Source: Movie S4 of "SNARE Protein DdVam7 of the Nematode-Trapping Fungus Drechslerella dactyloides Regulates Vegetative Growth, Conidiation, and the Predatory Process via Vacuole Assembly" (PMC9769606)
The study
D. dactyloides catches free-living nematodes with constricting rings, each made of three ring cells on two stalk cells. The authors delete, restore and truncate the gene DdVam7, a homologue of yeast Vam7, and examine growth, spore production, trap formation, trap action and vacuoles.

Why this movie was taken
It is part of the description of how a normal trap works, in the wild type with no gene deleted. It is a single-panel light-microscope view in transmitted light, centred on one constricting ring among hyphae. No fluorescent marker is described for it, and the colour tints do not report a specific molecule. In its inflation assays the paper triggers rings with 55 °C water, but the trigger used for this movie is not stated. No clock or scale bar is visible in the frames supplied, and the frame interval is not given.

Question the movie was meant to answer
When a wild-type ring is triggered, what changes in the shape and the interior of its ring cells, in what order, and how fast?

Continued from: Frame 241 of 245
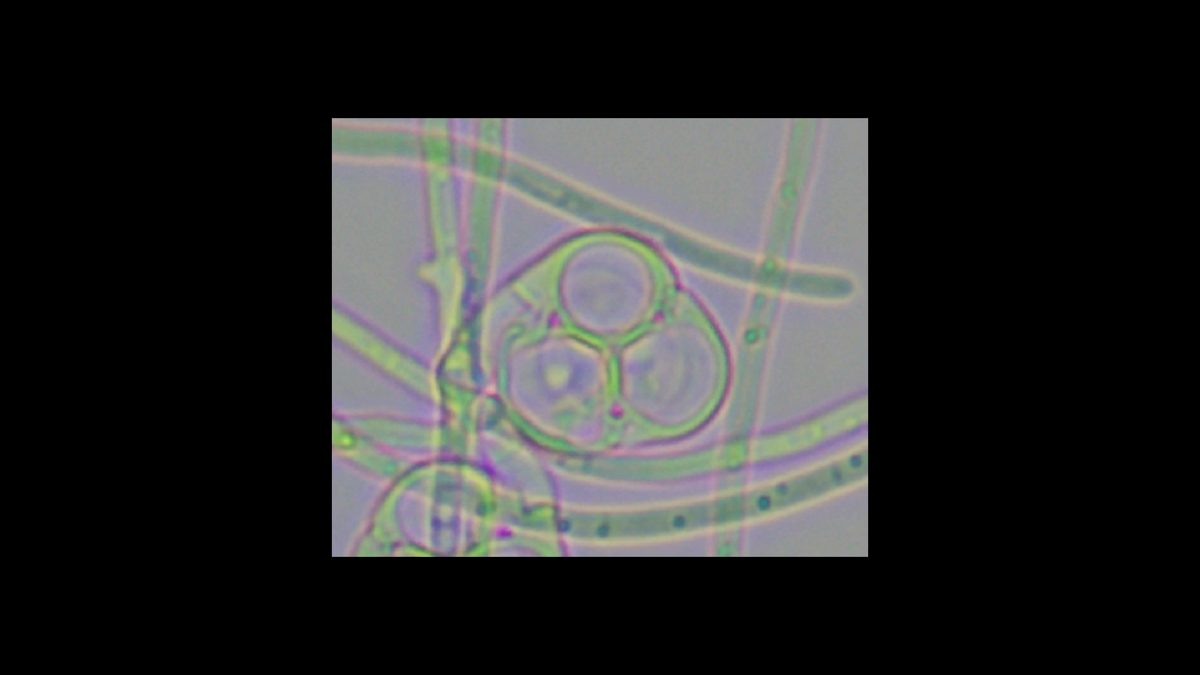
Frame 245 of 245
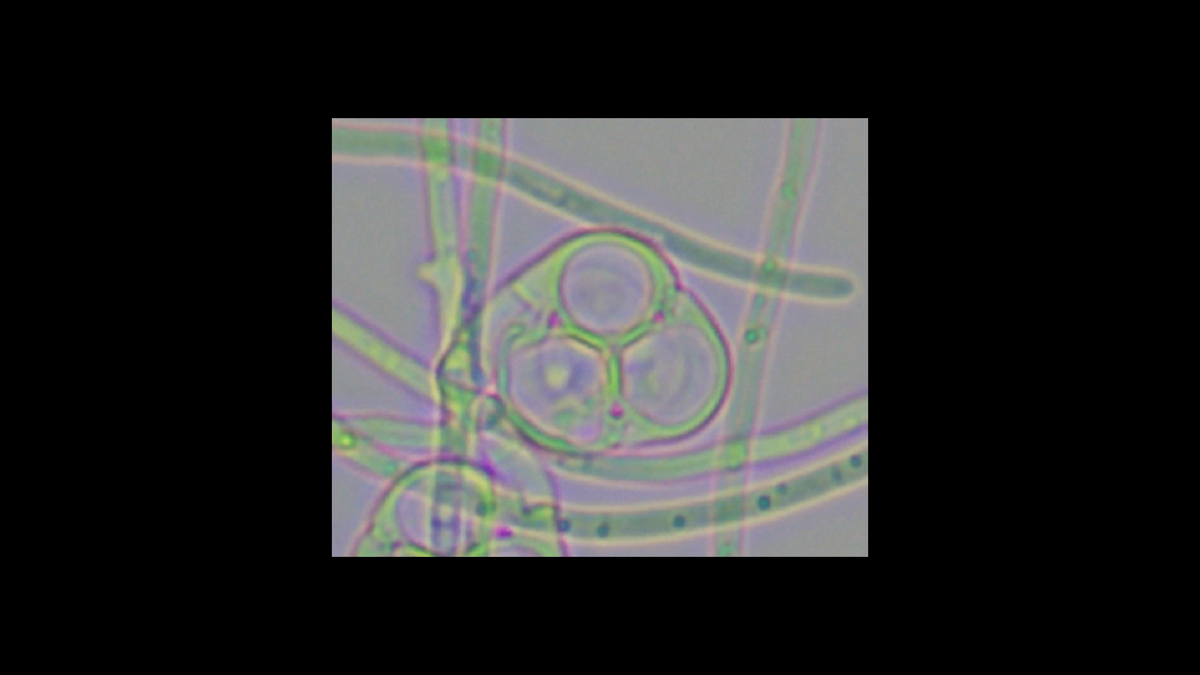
The ring cells do not visibly change over these last four frame intervals. Each stays inflated around its dominant vacuole, with the faces pressed together along the same three seams and only small gaps left beside the septa. The refractile spot and clumped cytoplasm in the cell beside the stalk also stay put, so there is no new fusion, shrinkage or leakage. Frames 241 to 244 repeat one picture, but frame 245 is a new one, so this last match is a real, if brief, test of stability. Turgor probably still holds the trap shut.

The movie therefore ends with a closed wild-type trap and lasting large vacuoles, a reference for the mutants. My frame 241 ordering needs one limit: large vacuoles become visible only after closure, but fusion of small, unresolved vacuoles could have begun during the swelling itself. Vam7's role, and the true speed of each step, cannot be read from this movie alone.

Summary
A constricting ring kills by turning stored readiness into sudden turgor-driven swelling. Here the three slender ring cells are shown around an open lumen through frame 9, and at frame 10 all three have ballooned inward. At frame 15 their faces nearly seal the lumen, and at frame 26 they have tightened a little more. The septa stay pinned, leaving small gaps beside them.

Large vacuole-like compartments became visible only later. The cell beside the stalk led at frame 34, followed by the second cell at frame 42. The third cell went from patches (frame 34) to lobes (42), an oval (50) and a sharp, rounded vacuole (55), which then slowly gained about fifteen percent in outline by the end. The stalk-side cell apparently joined its small vacuole to the large one gradually, between frames 93 and 117. The closed shape held to frame 245. Probably water entry stretched the wall inward, then many small vacuoles fused, squeezing cytoplasm into a rim. Turgor probably kept the trap shut.

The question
The movie answers this partly. The order of visible changes is clear: the cells swell inward (frames 9 to 10), close and tighten (15 to 26), then gain large vacuoles (34 to 55), with late rearrangement in one cell (93 to 117). Large vacuoles are therefore not needed to start closure, although fusion of unresolved small vacuoles could have begun during swelling.

Speed is not answered. The 245 frames hold only about 30 different pictures, each repeated for up to about 14 frames, and the time between pictures is unknown. Most of the swelling falls between the first picture (frames 1 to 9) and the second (10 to 14); other work gives 0.1 to 1 second for it (PMC10651832). The pauses between jumps are repeats, not biology. Fusion is inferred from compartments joining and rounding, without a membrane marker or a caught merger. Vam7's role is not tested here.

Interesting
The ring's outer contour drew inward by roughly a tenth on firing (frames 1 and 25), while each cell bulged into the lumen. Swelling may shorten the outer wall as the cells round up, sharpening closure. I am fairly confident of the shrinkage, though focus shifted, but less so of the cause. Fast imaging in depth with a wall stain would test it.

The ring cells consolidated vacuoles out of step, although they swelled almost together (frames 34 to 55). Each cell may regulate fusion separately behind its septum. The asynchrony is clear; its cause is a guess. In the paper's example of incomplete inflation (Movie S5), the lumen stays partly open and the cells still hold several separate vacuoles at the end. Consolidation and full swelling may therefore go together, but with one ring of each kind, which causes which is open. Vacuole-membrane and calcium reporters imaged together could separate trigger timing from fusion rate.

The neighbouring ring also swelled and gained a large vacuole, while nearby hyphae showed no comparable change and their granules kept their places (frames 25 and 50). Vacuolation may follow inflation rather than a stimulus felt by all cells. My confidence is moderate, since that ring is only partly visible. Blocking inflation osmotically during a heat trigger, with vacuoles labelled, would test it.

